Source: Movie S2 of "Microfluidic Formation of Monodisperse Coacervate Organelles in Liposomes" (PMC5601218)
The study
The authors use a glass microcapillary device to load oppositely charged polyelectrolytes into water-in-oil-in-water double emulsion droplets, as a route to cell-like compartments. No living cells are used.

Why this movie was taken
It follows double emulsion droplets after they are made. Each starts as an aqueous core, loaded with a polycation and a polyanion that mix into many (sub)micron coacervate droplets, inside an oil shell of chloroform and hexane (30:70) with the phospholipid egg PC; the outside water contains PVA and the surfactant F-68. The solvents evaporate over time. The matching text describes poly-L-lysine with ATP (10 mM each), but the movie label does not name the pair. The view appears to be greyscale transmitted light, with no fluorescent marker evident. A title card comes first. It gives "Sample rate: 12 ppm", probably pictures per minute (about 5 s apart), and playback at 15 frames per second. No clock or scale bar is seen in the frames checked.

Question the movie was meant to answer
What happens over time to the oil shell, and to the material inside the aqueous core?

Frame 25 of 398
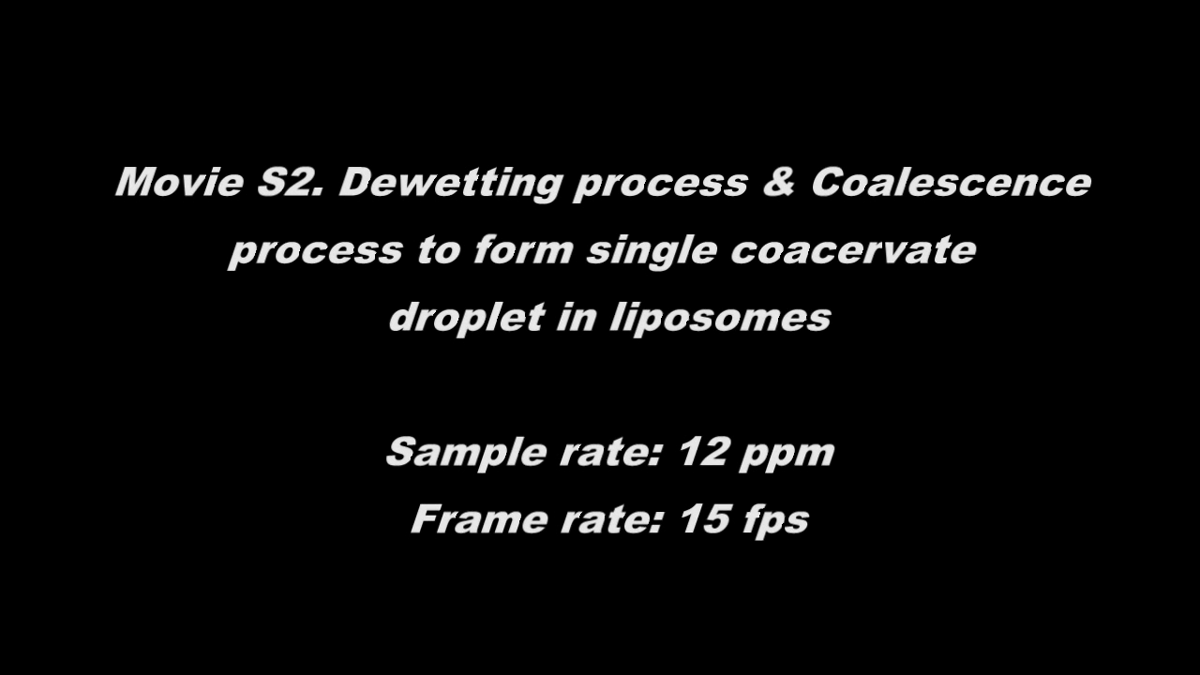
The system is a cell mimic with no living parts: an aqueous core wrapped in a chloroform-hexane shell carrying egg PC, suspended in water with PVA and F-68. Inside the core, a polycation and a polyanion (poly-L-lysine and ATP in the matching text, though unnamed here) attract each other, release their counterions and separate into polymer-rich coacervate droplets, a simple stand-in for membraneless organelles.

Egg PC should coat both oil-water interfaces as monolayers. In similar emulsions, as chloroform, the better lipid solvent, leaves, the two monolayers begin to adhere; the oil then retreats from between them into a side pocket, leaving a bilayer around the core. This is dewetting, driven by the balance of interfacial tensions. Meanwhile coacervate droplets, being liquid, can collide and fuse, lowering their total surface area, and usually settle because they are denser than the surrounding solution.

The movie asks whether the shell becomes a liposome membrane and whether the many coacervates become one. Only the title card is present, so the state of shell and core cannot yet be judged. It names both dewetting and coalescence to a single droplet, which are the authors' claims to test. At 12 pictures per minute, probably one every 5 s, fast fusion steps could fall between frames.

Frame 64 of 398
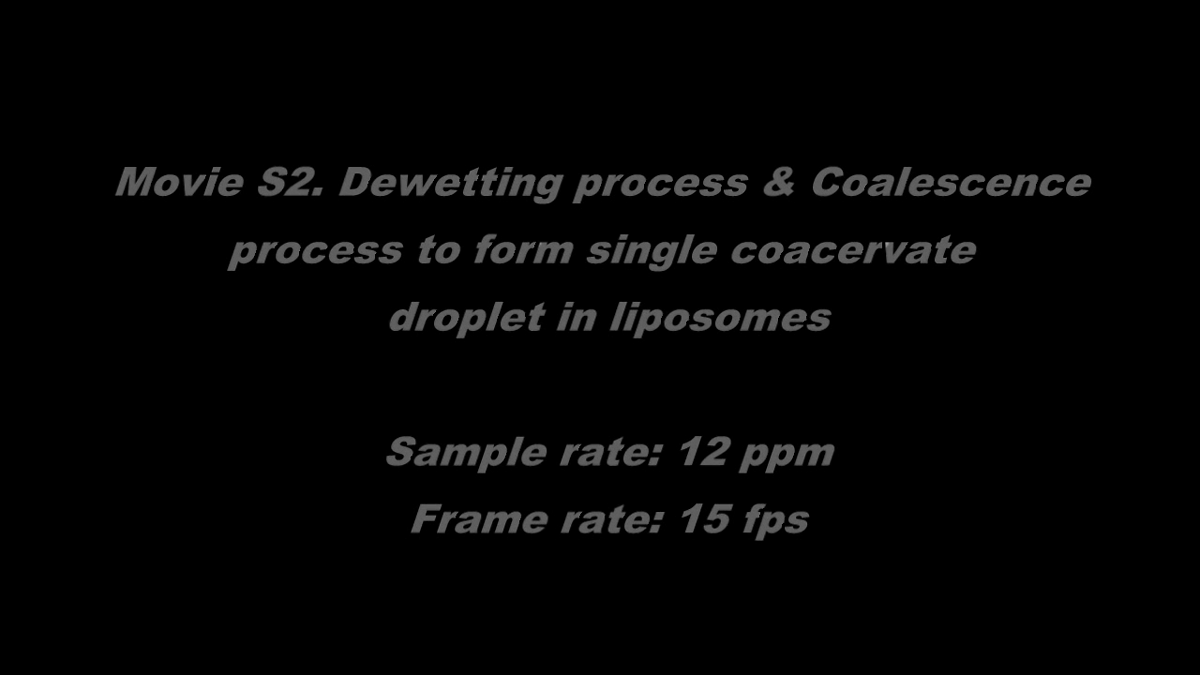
The droplets have not yet come into view: only the title card is present, fading out, so this interval says nothing about the oil shell or the coacervates, and no experimental time can be counted from it.

What matters is the state in which the droplets first appear. Solvent probably begins leaving the shell as soon as the emulsion is collected, and polycation and polyanion begin condensing once they meet in the core, so both processes may already be under way when recording starts. An even oil shell around a core clouded by many fine, light-scattering coacervates would mark an early stage. Oil already gathered to one side, or a few large coacervates in a clear core, would mean that part of the dewetting or fusion happened before filming. The order of the two is also open, since coacervates could fuse inside the core whether or not the oil has retreated.

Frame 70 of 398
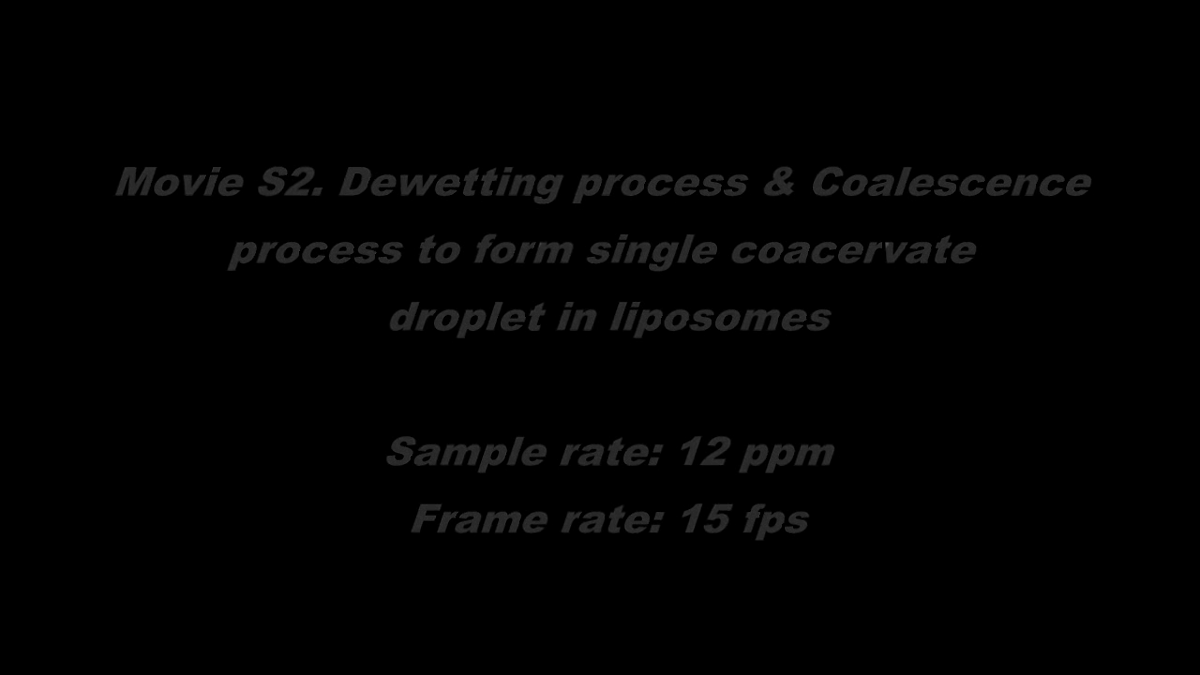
The double emulsion droplets are still not in view; the title card has only faded further, so this interval gives no evidence about the oil shell or the coacervates. The droplets' age when filming begins also stays unknown, because the card does not say how long after collection the recording starts.

One point will matter once they appear. In transmitted light, contrast comes from differences in refractive index, so the oil shell and any large coacervates should show clear edges, while submicron coacervates would probably register only as a haze or grain in the core. A core that clears could therefore mean that fine droplets have fused into fewer, larger ones, but also that they have settled out of focus or dissolved. Seeing larger droplets grow as the haze fades would favour growth by fusion or by transfer of material between droplets.

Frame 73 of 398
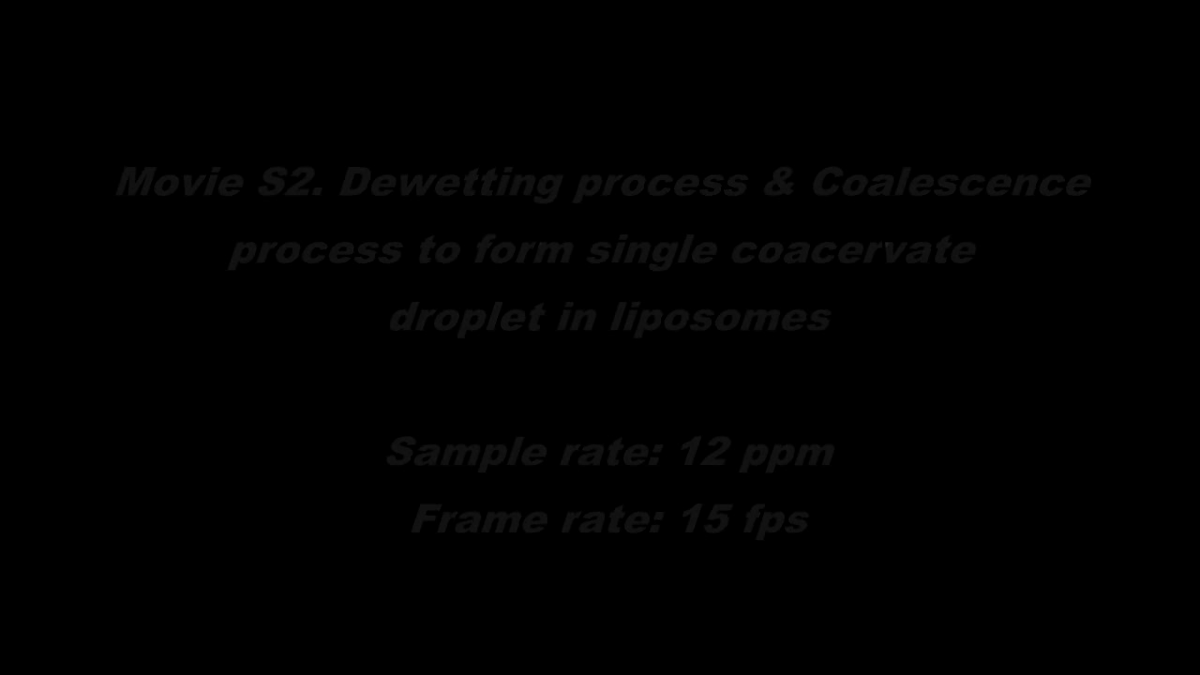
The double emulsion droplets have still not appeared. The title card is almost gone, and nothing of the shell or core shows through it, so this interval neither supports nor weakens any expectation about dewetting or coacervate fusion.

One distinction will help once the droplets appear. Solvent loss alone would probably thin and shrink the shell while leaving it wrapped around the core, whereas dewetting would move oil to one side and leave part of the core bounded only by a thin membrane, with a contact angle where the oil meets it. A transmitted-light view could show that shape change, but it could not by itself prove that the remaining film is a single lipid bilayer.

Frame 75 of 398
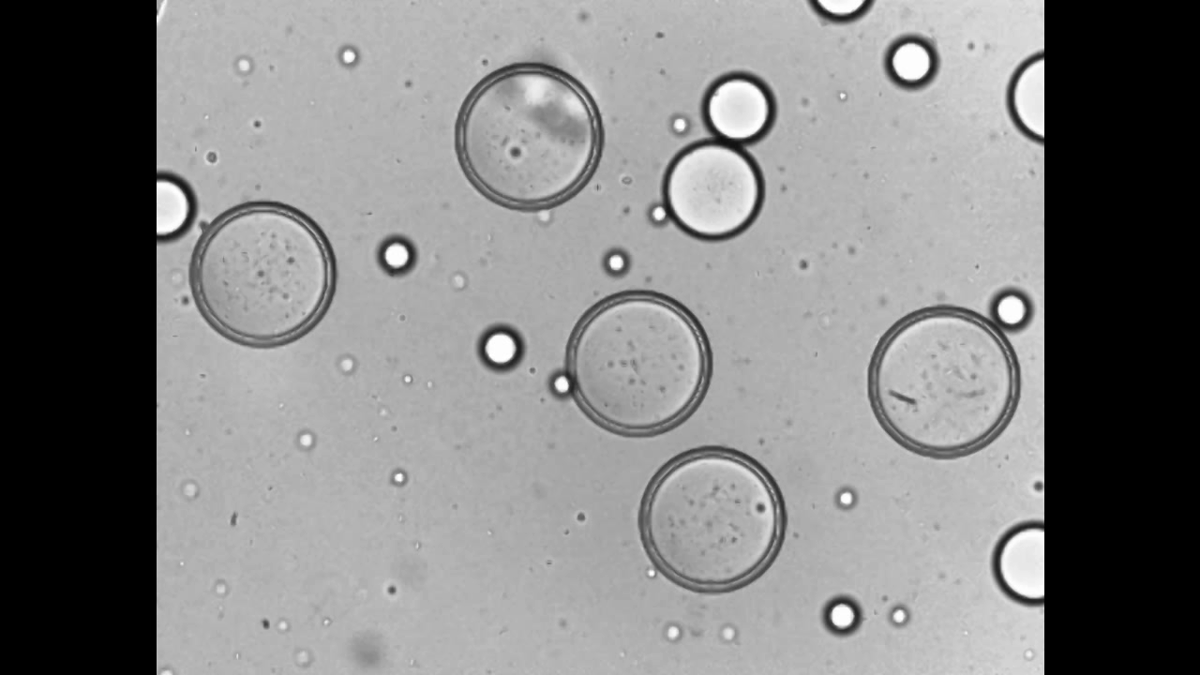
The double emulsion droplets are now in view, at an early stage. In five of them the oil shell still wraps the whole aqueous core, seen as a thin double rim of nearly even width, with no side pocket or contact angle. Interfacial tensions therefore probably still favour oil between the two lipid-coated interfaces, although a cap lying directly above or below a core could be hidden.

Each core holds scattered dark specks in a fairly clear interior, probably coacervates that have grown to resolvable size, with finer ones perhaps unseen. A few bodies are larger, so some fusion may predate filming. Similar specks lie outside, so not every speck need be a coacervate. A straight rod seen across one core is not the rounded shape expected of a relaxed liquid droplet; one image cannot tell whether it lies in the core or beneath it on the chamber floor.

The bright, thick-edged spheres are probably oil droplets lacking a core. With only one image so far, neither process has yet been seen to move.

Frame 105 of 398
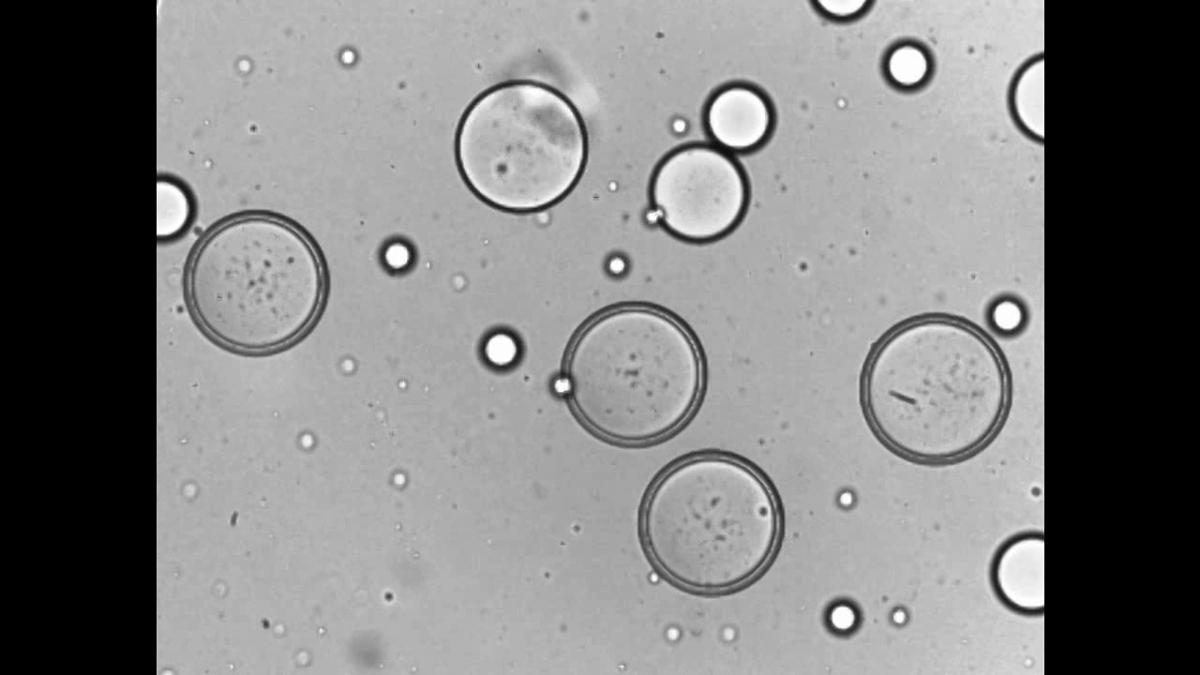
One droplet has abruptly lost its uniform oil shell, while the other four keep theirs. Its double rim gives way to a single dark edge, the outline shrinks by about a tenth and the interior brightens, all between two successive pictures. Each picture is held for two movie frames, so that step is about 5 s and one frame about 2.5 s. This is too fast for evaporation alone, and the shell does not thin visibly first: its outline and inner rim keep their size until the last picture before collapse. Failure may begin where a view from above cannot show it, perhaps beneath the core, which is denser than the oil and should sit where the film is thinnest. It may have dewetted, with the light oil gathering as a cap above the core, or the core may have burst, leaving oil. The specks still seen through it would fit the cap, but could also lie underneath, so membrane formation is not shown.

In the intact cores, coacervates shift and partly cluster, and in some cores appear fewer and larger, consistent with settling and early fusion, though no single merger can be followed.

The rod stays put while the droplet above it drifts, so it probably lies outside, on the chamber floor.

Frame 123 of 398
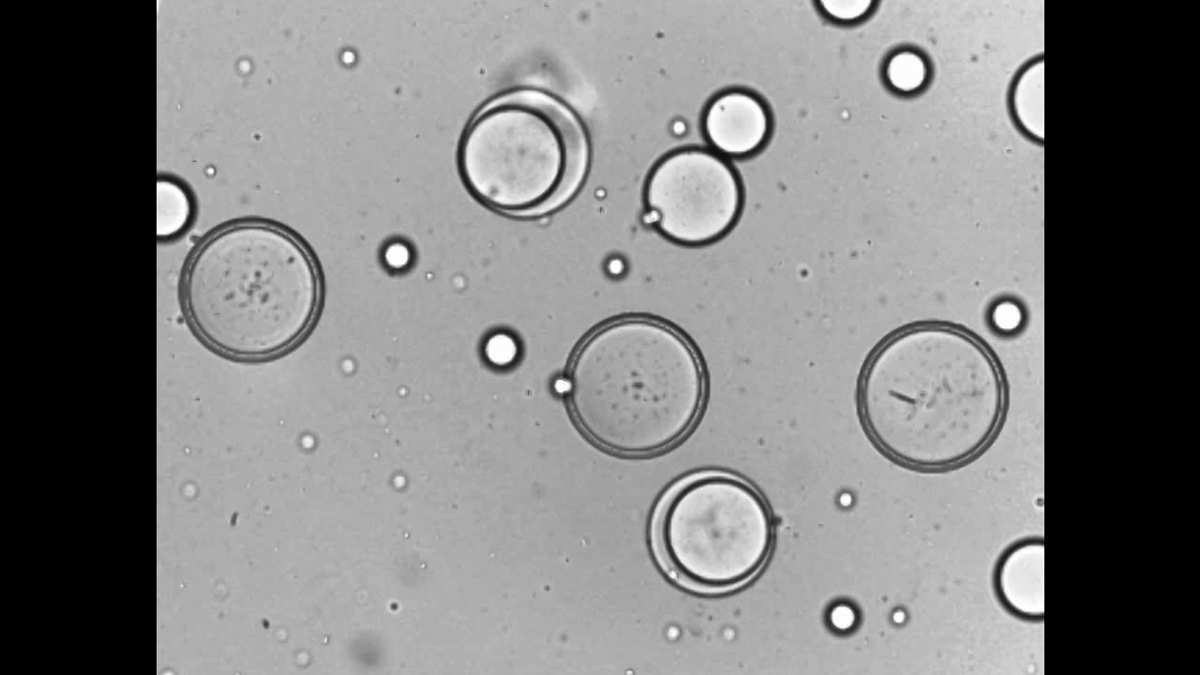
The oil is dewetting from the cores, so a burst core in the first droplet now looks unlikely. A thin-edged core persists there at nearly constant size, while the bright, thick-rimmed oil contracts over it and moves off-centre. A second droplet repeats the sequence: its even shell collapses between two successive pictures (about 5 s), then a thin rim emerges from behind the shrinking oil in the next one. That rim is about as wide as the core was before, so the core seems to keep its contents.

Capillary forces probably drive the fast collapse once the two lipid monolayers adhere. The slower contraction is probably mostly the flat cap rounding up as its contact angle steepens. Bulk solvent loss seems minor, because a core-free oil droplet nearby keeps its width. Lipid must presumably seal the exposed core, though a single bilayer is not shown.

The cap acts as a lens and blurs the coacervates, so fusion cannot be judged in these two. The other three keep even shells and separate, partly clustered specks; shells therefore fail individually, before coacervates become one.

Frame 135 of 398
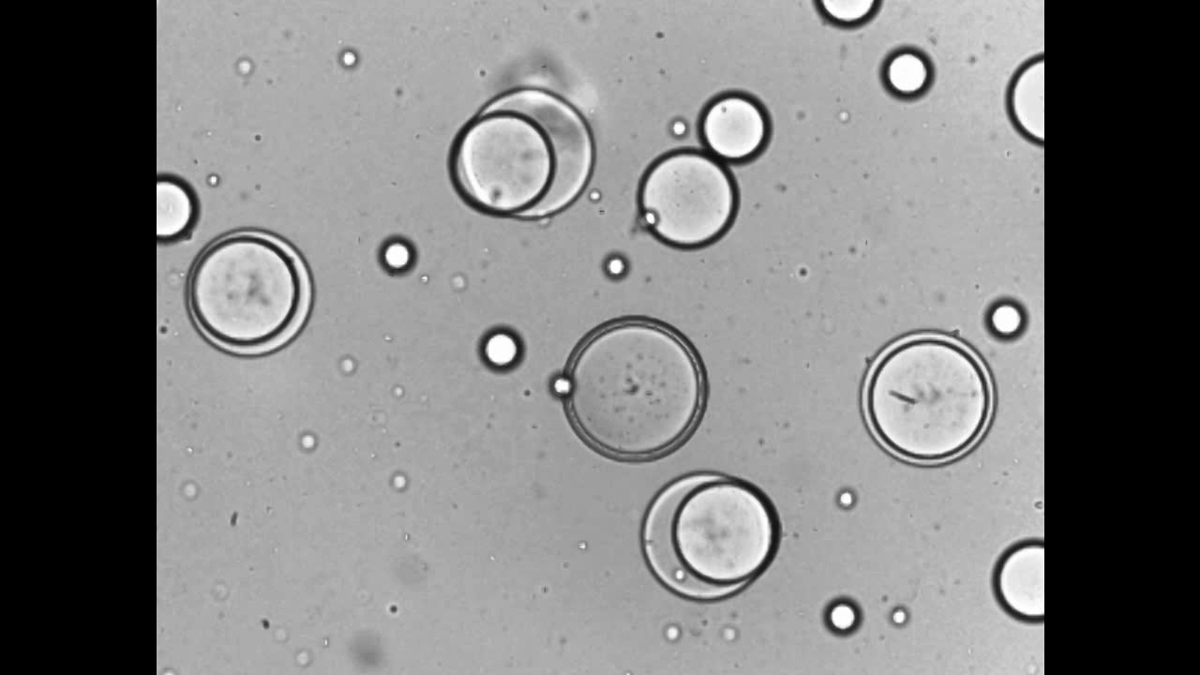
Dewetting has now spread to four of the five double emulsion droplets. The left and right droplets lose their even shells separately, about eight movie frames apart (roughly 20 s at 2.5 s per frame), each essentially between two successive pictures. In both, a thin core rim then appears around the contracting oil, so the cores survive here too. The staggered sequence favours a local threshold in each droplet over a disturbance striking all at once. That threshold may be an oil film thin enough under the core for its monolayers to adhere; the visible side of each shell keeps nearly the same thickness until it fails. The central droplet still keeps its shell.

In the two earlier droplets, the oil shifts farther sideways and now overhangs the core edge. Its contact angle is probably steepening, turning a spread cap into a bead that tips off the top; the differing directions argue against a shared flow. The oil remains attached.

Several specks persist in the intact core and through the newest caps, many gathered centrally, as expected if coacervates settle into the curved bottom. They have not become one droplet.

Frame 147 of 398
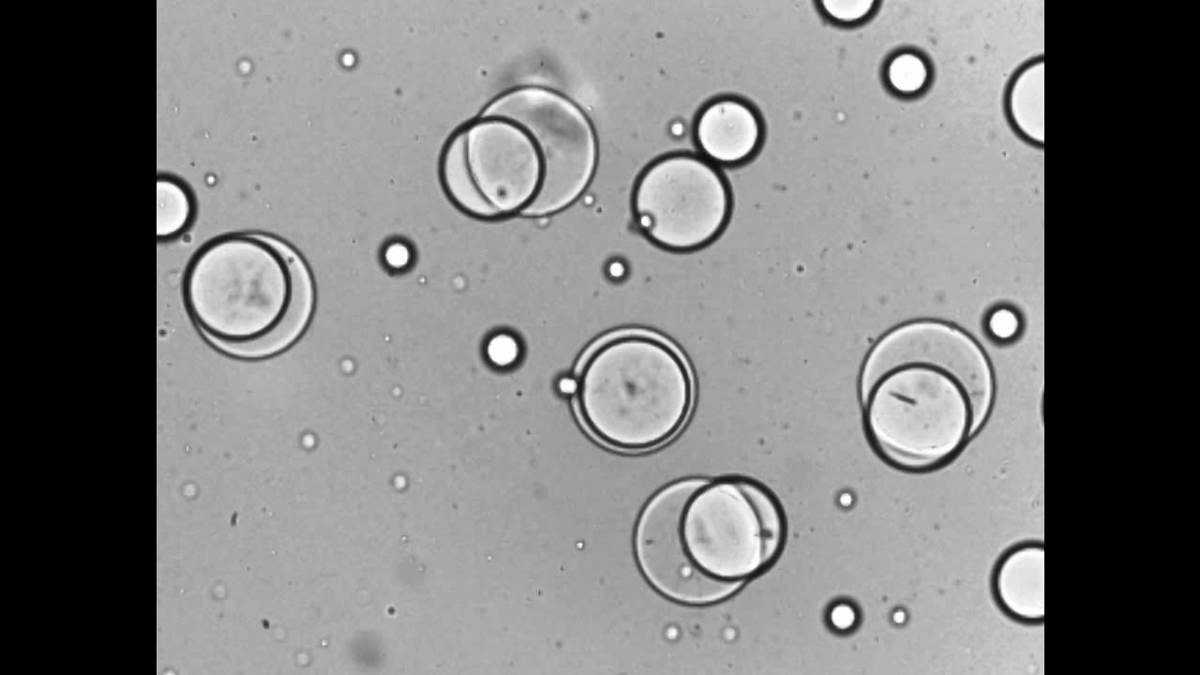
Dewetting has now reached all five double emulsion droplets. The central one, last to hold its shell, is caught part-way: one picture shows its outline between shell and core width, and the next shows it down to core width (about 5-10 s in all). Its thin core rim emerges as the oil contracts inward, so this core survives too.

The right droplet's oil rounds up and slides from the top of its core to overhang the edge within about eight frames (20 s). In the two earliest droplets the oil beads travel farther outward yet barely shrink, so surface-tension rearrangement, with an increasing contact angle, probably drives this stage more than solvent loss. Each bead still overlaps its core, so separation is not shown.

The uncovered core regions stay round and closely match the outside water in brightness, as expected for water bounded by a thin film, presumably lipid. The central droplet's specks look more tightly clustered, but the oil cap distorts them. The uncovered regions hold only scattered specks, so coalescence into one coacervate is not yet evident.

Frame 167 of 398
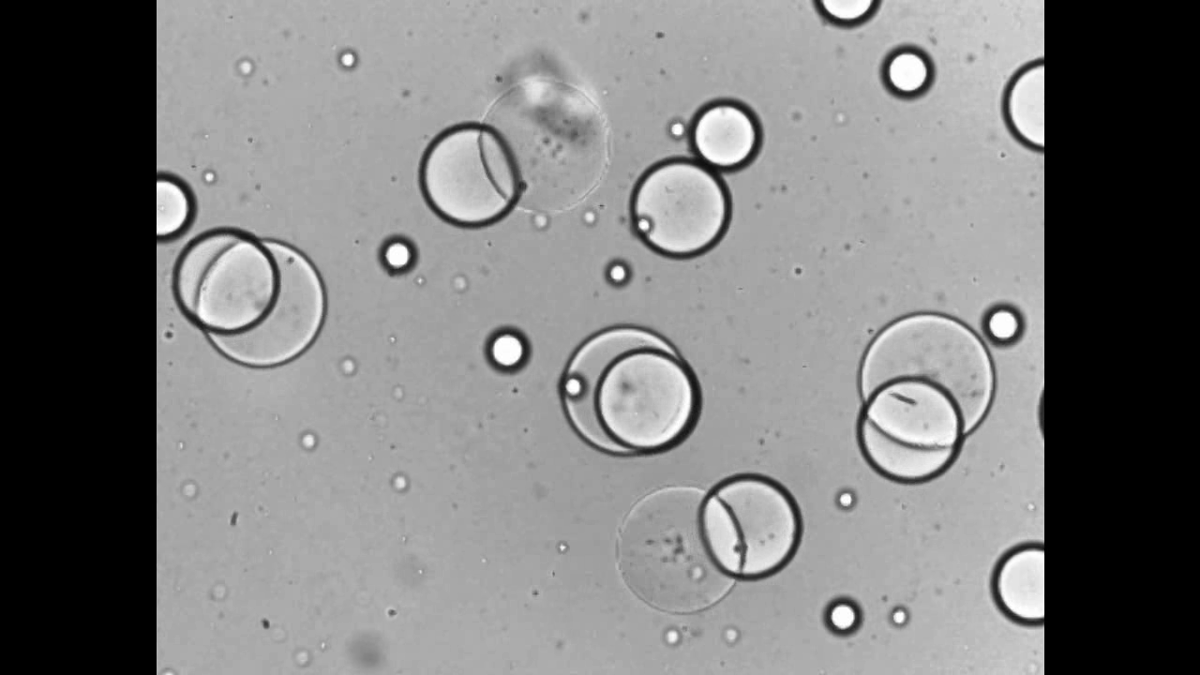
The two earliest droplets are now mostly free of their oil, which still clings as a bead to one side of each core. Core and bead move apart in opposite directions, fitting an internal capillary force as the contact angle steepens rather than a passing flow. The bead barely shrinks.

As the oil withdraws, both exposed core rims fade to faint, thin outlines, mainly late in the interval, while the cores keep nearly the same width. The coacervates inside sharpen as the rims fade, so each core probably shifts in height through the focal plane as its buoyant oil leaves the top. Drainage of residual oil towards a thinner, perhaps bilayer, film could also weaken the rim, but rim contrast alone cannot show it.

Uncovered, both cores show several separate dark coacervates gathered near the centre, likely settled at the curved bottom. They have clustered but not become one, so dewetting is running ahead of coalescence.

The other three repeat the sequence at earlier stages: the left and right oil beads overhang farther, and the central one has just slid to its core's edge.

